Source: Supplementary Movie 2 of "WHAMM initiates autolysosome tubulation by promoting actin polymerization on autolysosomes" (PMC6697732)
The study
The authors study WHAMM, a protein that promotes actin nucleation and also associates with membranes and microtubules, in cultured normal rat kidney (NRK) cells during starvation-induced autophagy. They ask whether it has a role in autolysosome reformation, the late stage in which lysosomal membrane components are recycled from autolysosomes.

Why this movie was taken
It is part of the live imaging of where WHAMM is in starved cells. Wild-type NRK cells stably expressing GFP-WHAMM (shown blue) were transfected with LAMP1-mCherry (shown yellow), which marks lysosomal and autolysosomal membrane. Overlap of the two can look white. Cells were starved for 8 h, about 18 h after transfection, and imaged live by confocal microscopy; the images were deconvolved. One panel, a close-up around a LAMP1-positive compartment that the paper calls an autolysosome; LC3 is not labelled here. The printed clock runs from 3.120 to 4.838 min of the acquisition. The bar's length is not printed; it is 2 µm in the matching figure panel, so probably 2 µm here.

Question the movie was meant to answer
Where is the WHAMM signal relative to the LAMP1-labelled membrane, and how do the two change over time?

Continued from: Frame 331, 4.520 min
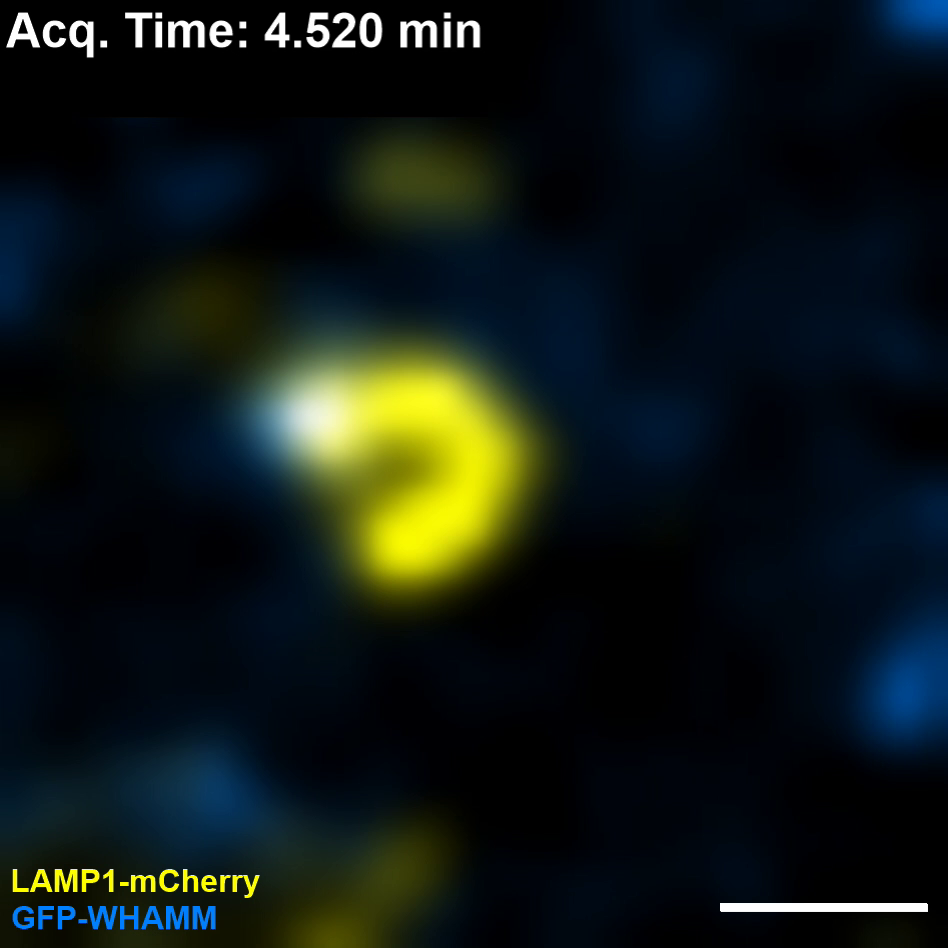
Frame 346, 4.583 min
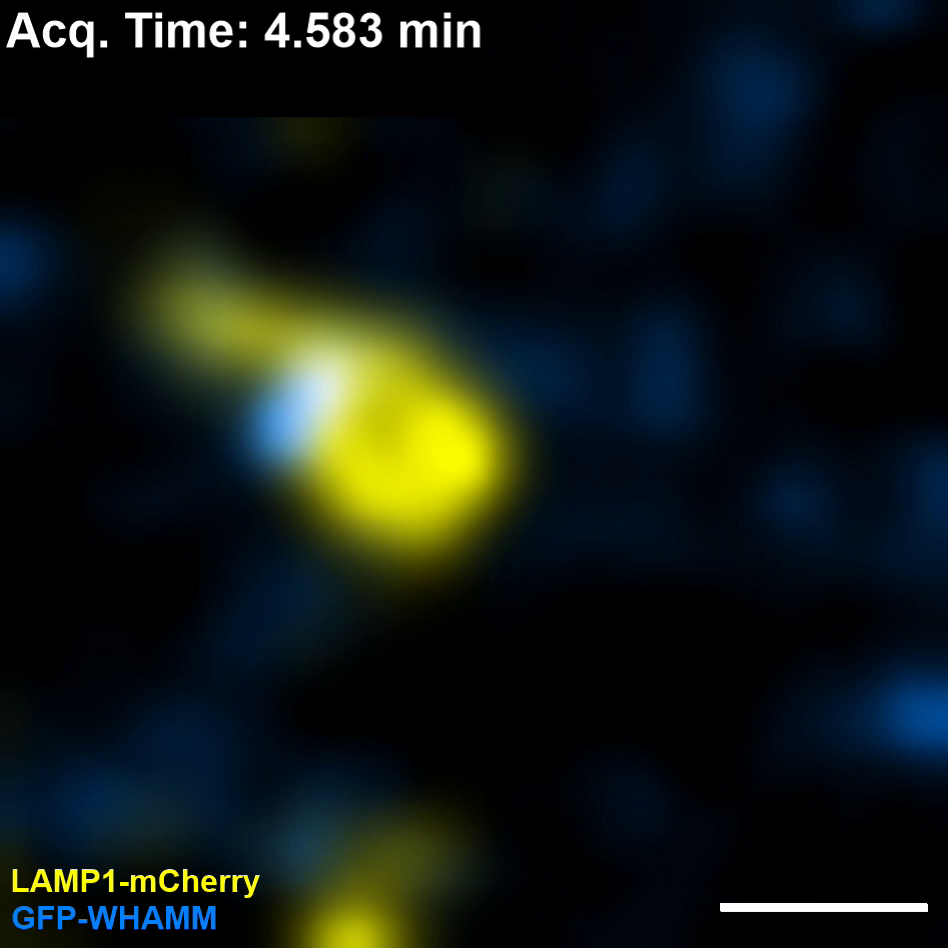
The autolysosome now has its clearest short tubule so far: a continuous LAMP1 finger runs about 1.5 µm (if the bar is 2 µm) from the body through the place where the dim knob lay about 4 s ago. LAMP1 has stood out at this pole, as knob, strand or finger, for about 38 s, so membrane more likely filled, or came back into focus along, an existing extension than grew there from nothing. This makes the release and separate-lysosome readings of my last note less likely, although a lysosome touching or fusing here could look similar.

WHAMM, at this pole for about 80 s, stretches across the angle between finger and body. Its brightest part overlaps LAMP1 at the finger's base, with a tail just outside, and only a weak trace reaches the outer finger. Arp2/3-driven actin could therefore brace the base while a motor holds or pulls the tip, as expected for early reformation.

The lumen has nearly filled with LAMP1 signal, so tilt or a focus shift probably contributes to the new shape.

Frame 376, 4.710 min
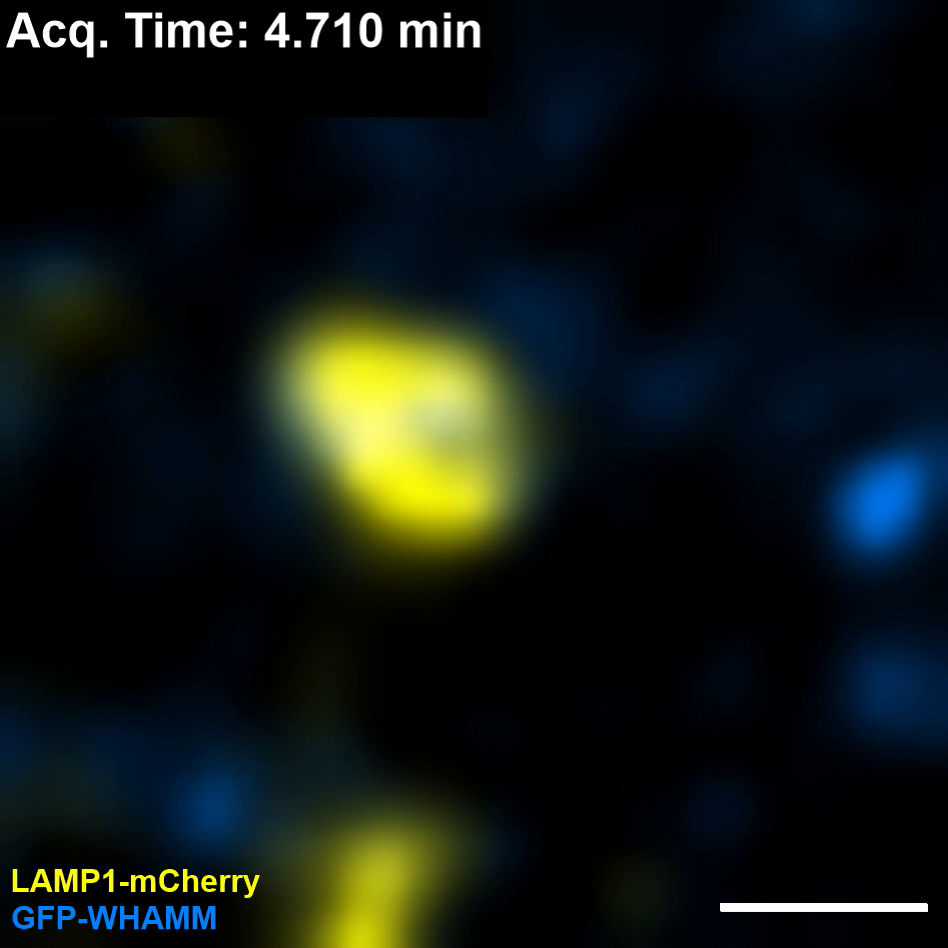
The autolysosome lost its extension over about 8 s, after carrying it in some form for about 42 s, and its compact WHAMM patch then spread out. By 4.647 min the finger was a faint LAMP1 stub against a body with an open lumen, and WHAMM had moved roughly 0.4 µm inward (if the bar is 2 µm), to the lumen's edge. As WHAMM is cytosolic, it was more likely on the vesicle's near or far face than inside, which suggests the organelle rolled.

Now the stub is gone and WHAMM is a diffuse overlap along the old pole and around the lumen. Its peak has nearly halved, but its total over the organelle is about the same as 4 s ago. WHAMM therefore more likely spread over the membrane, or was turned face-on, than dissociated, so "stable domain" now looks too strong.

A dim LAMP1 patch with WHAMM haze lies about 1.3 µm beyond the stub's former position, separated from the body by a clear gap. Moving there would need about 0.3 µm/s, plausible for motor transport. This is the best candidate yet for a released tubule fragment, a possible proto-lysosome. However, the cut itself was not seen, and retraction plus a passing lysosome would look alike.

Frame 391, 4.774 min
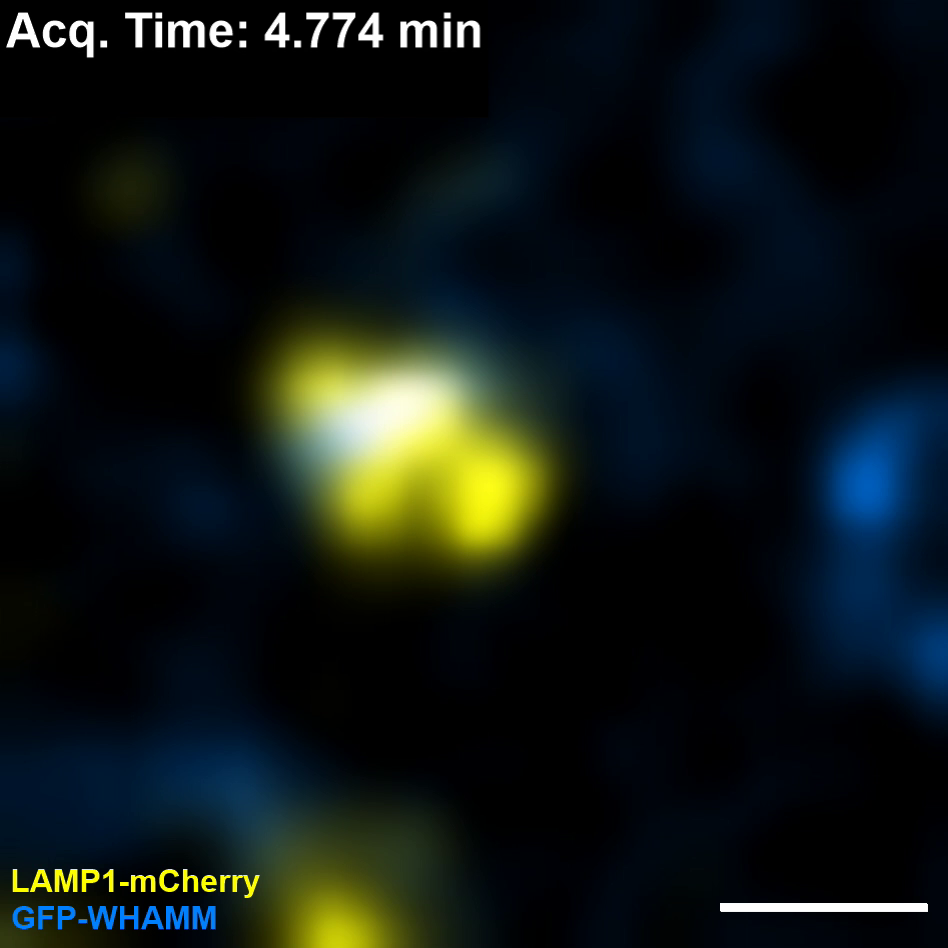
The autolysosome has regained a concentrated WHAMM signal, so the dispersal in my last note was brief and lasting dissociation is unlikely. In about 4 s the diffuse signal has become a bright band roughly 1.5 µm long (if the bar is 2 µm), running from the old pole to the former lumen edge. WHAMM may have clustered again, been newly recruited, or come back into focus as the organelle turned. Most of the band now overlaps strong LAMP1.

The membrane has changed with it: the compact body is now divided into a lobe on one side of the band and two on the other, with a dim notch between those two. WHAMM-activated Arp2/3 actin along the band might indent the membrane or brace a constriction, but a patch on the vesicle's near face would look similar.

No new tubule extends. The dim LAMP1 patch I proposed as a released fragment is gone; another faint spot lies nearby, but I cannot match them, so release remains unproven.

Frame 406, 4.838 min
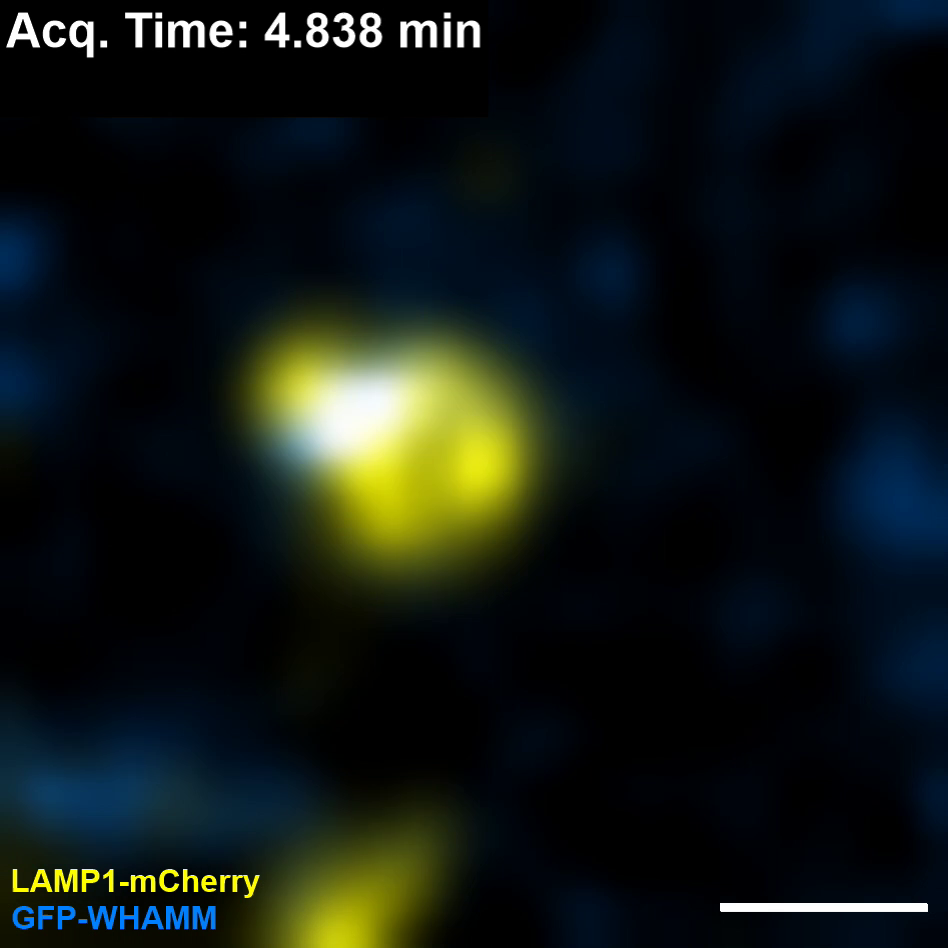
WHAMM lies on the autolysosome at the junction between a small LAMP1 lobe and the larger body. In about 4 s its band shortened modestly to a patch roughly 1.4 µm long (if the bar is 2 µm), overlapping strong LAMP1 almost entirely, while the total WHAMM signal stayed the same, so it rearranged without net recruitment. The body rounded up around a faint lumen, closing the notch of my last note, so that notch was probably a passing view of the lumen, not an actin-driven indentation. Arp2/3 actin might now brace or squeeze the lobe's neck, though a patch on the vesicle's near face would look alike.

No tubule extends, and the faint LAMP1 spots nearby have gone or nearly faded, so release remains unproven. A neighbouring LAMP1 compartment has a clearer taper with little WHAMM, so elongated LAMP1 shapes need not carry a visible patch.

Across about 95 s, WHAMM keeps returning to the part of this membrane that buds and extends. That fits a role in early reformation, but the movie shows association, not that WHAMM drives the shape changes.

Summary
In starved cells, autolysosomes recycle lysosomal membrane. In other work, PI(4,5)P2 recruits clathrin, which is needed for budding, and kinesin KIF5B and WHAMM, which help extrude tubules (PMC7773396). At 3.120 min, WHAMM lay in separate puncta around the LAMP1-labelled autolysosome. By 3.247–3.311 min it had gathered at one pole, on a rounded bud, and it kept to this side until about 4.65 min, moving between base, side and tip and dimming at 4.011 and 4.329 min. A bud recurred there from 3.311 min and a finger appeared at 3.692 min. From 3.947 to 4.647 min, about 42 s, an extension was present in every exposure, as knob, strand or finger, about 2 µm from the body's centre (if the bar is 2 µm); the finger was clearest at 4.583 min. It was gone at 4.710 min, when a dim LAMP1 patch lay farther out, a possible released fragment. WHAMM then spread over the organelle and gathered again by 4.774–4.838 min. No scission was seen, and rolling or focus could explain some shapes.

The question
The movie answers this partly. WHAMM does not coat the autolysosome evenly: it concentrates in a patch at the pole where LAMP1 membrane buds and extends, usually at the base or side, while the opposite rim stays nearly free. WHAMM puncta are also denser on that side, so capture from a nearby pool is possible. The patch lies almost wholly over LAMP1 at 3.311, 3.438, 3.947 and 4.647–4.838 min, but mostly outside it at 3.247, 3.883, 4.392 and 4.456 min. The two therefore associate persistently without always coinciding. WHAMM was at the pole before the long-lived extension, but brightened most after it appeared, so order does not establish cause. With one organelle, no actin label and no WHAMM-deficient comparison, the movie cannot show that WHAMM drives the shape changes or completes reformation.

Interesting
First, the extension keeps its place and moves with the organelle for about 42 s while its LAMP1 flickers between knob and finger. This suggests a tethered, stalled early tubule rather than repeated growth and collapse. I have moderate confidence; blur hides whether the neck is intact, and a docked lysosome could look similar. In the study's wash-out recording LAMP1 tubules reach about 4 µm, so this one is at most an early stage. Fast volumetric imaging with labelled microtubules and acute kinesin or Arp2/3 inhibition would test it.

Second, WHAMM on this organelle is clearly brighter from 4.138 min on, with peak signal about half as high again in most exposures, while cell-wide WHAMM brightness is nearly flat. I am moderately confident in the rise, but not in its cause: self-reinforcing recruitment, perhaps through PI(4,5)P2, capture of a nearby punctum, or focus. At 4.710 min the peak halved with the total unchanged, which points to spreading rather than loss. Photobleaching and a PI(4,5)P2 sensor would help.

Third, WHAMM often sits beside LAMP1 membrane, and a bright mobile WHAMM body elsewhere lacks visible LAMP1 (3.120–4.392 min). Some WHAMM may ride on another membrane, perhaps ER–Golgi carriers, that touches the autolysosome. I am confident of the LAMP1-poor pool, but not of contact. Tagging WHAMM at its own gene, ER and Golgi markers, and correlative electron microscopy would test this.

